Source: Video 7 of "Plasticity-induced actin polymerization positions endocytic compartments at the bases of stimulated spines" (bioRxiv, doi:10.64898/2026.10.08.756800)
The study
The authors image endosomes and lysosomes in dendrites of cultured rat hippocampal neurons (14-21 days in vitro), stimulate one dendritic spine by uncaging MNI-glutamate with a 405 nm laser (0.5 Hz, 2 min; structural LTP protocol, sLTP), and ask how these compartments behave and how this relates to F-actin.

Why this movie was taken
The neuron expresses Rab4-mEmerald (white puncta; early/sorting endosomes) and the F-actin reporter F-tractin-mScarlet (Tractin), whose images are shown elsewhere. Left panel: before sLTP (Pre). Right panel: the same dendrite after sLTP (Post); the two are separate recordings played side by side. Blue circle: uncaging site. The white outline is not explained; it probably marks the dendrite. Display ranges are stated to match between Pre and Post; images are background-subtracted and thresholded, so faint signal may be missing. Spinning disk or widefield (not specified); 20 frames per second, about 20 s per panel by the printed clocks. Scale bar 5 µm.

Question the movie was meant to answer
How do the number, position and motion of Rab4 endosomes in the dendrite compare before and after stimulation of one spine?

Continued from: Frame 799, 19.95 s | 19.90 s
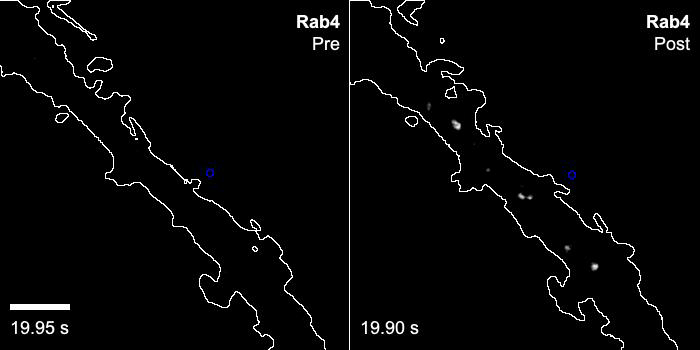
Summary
Rab4 endosomes sort internalized cargo and return some of it to the membrane; in dendrites, microtubule motors are known to carry them and actin can hold them (PMC6669925, shown for lysosomes).

Before stimulation, this shaft works mainly as a two-way route. Five clear carriers travel it in the first 16 s, zero to about three at a time, typically at 4–7 µm/s. One brakes from about 6.9 s, almost halts by 8–9 s and then resumes. At 10.9 s an inward endosome meets an elongated carrier head-on; they overlap and stall, separate by 11.7–11.9 s and run on, most likely in their original directions. After 16.0 s no carrier runs through. A few faint spots flicker near threshold without moving.

After stimulation, about seven endosomes occupy the shaft from the first frame. Six stay near their starting positions through 19.90 s, some dimming or changing shape. The seventh creeps in bouts, typically at 0.3–1 µm/s, passes a held neighbour and parks by 12.6 s. None is seen entering the stimulated spine. Stronger anchoring or weaker motor engagement would explain the holding; neither is visible.

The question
The movie answers the comparison clearly for this dendrite, but its cause only partly. Detectable endosomes rise from zero to three clear ones at a time to about seven (Pre 0.00, 7.90 and 19.95 s; Post 0.10 s). They spread over about 16 µm of shaft on both sides, the nearest about 4 µm from the site, so recruitment into the spine is not seen. Fast runs (Pre 0–16 s) give way to mostly held endosomes (Post 0.10–19.90 s). Their arrival was not recorded. Thresholding or focus could inflate the count, since Pre has faint non-moving spots and the outline is wider in Post; the loss of motion is firmer.

Two other movies of the study help. Another stimulated dendrite also changes from runs to mostly held endosomes. A mock-stimulated one, with laser but no caged glutamate, keeps fast runs. This makes glutamate input, not the laser, the likely cause. However, the mock dendrite has static endosomes throughout, and the other dendrite's Pre recording has one that stops for about 10 s, so stimulation probably shifts the balance toward holding instead of creating it. Actin is not shown here. In earlier work, the same kind of stimulation reduced active transport of receptor-carrying vesicles near the site, and shaft actin polymerized over about 30 µm of dendrite around it (PMC11326776). Endosomes held up to about 10 µm away would fall within such a zone.

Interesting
1. A head-on meeting delays two carriers unequally: the inward one loses about 0.4 s, while the elongated one stays for about 1 s (10.8–11.8 s) and leaves only once its partner has gone. Each regains about its original Rab4 signal, so delayed passing is likelier than a large exchange of membrane. They may obstruct or tether each other on shared or neighbouring microtubules. The stall is clear, its mechanism uncertain. Two-colour or photoconverted Rab4, with labelled microtubules, would test identity and exchange.

2. An elongated carrier, 1.3–1.8 µm long, moves at about 6 µm/s. It may be a recycling tubule rather than vesicles in train (moderate confidence); Rab4 marks mobile tubules in other hippocampal neurons (PMC2808209). The speed is high for motors, so the clock should be checked. Fast super-resolution imaging with a cargo such as transferrin receptor would help.

3. Holding after stimulation is selective: one endosome passes a held neighbour and later parks itself. Individual endosomes may differ in motors or actin tethers, and any signal would have to reach well beyond the spine (low confidence in mechanism). Motor co-imaging and acute actin or myosin inhibition, along longer dendrites, would test this.

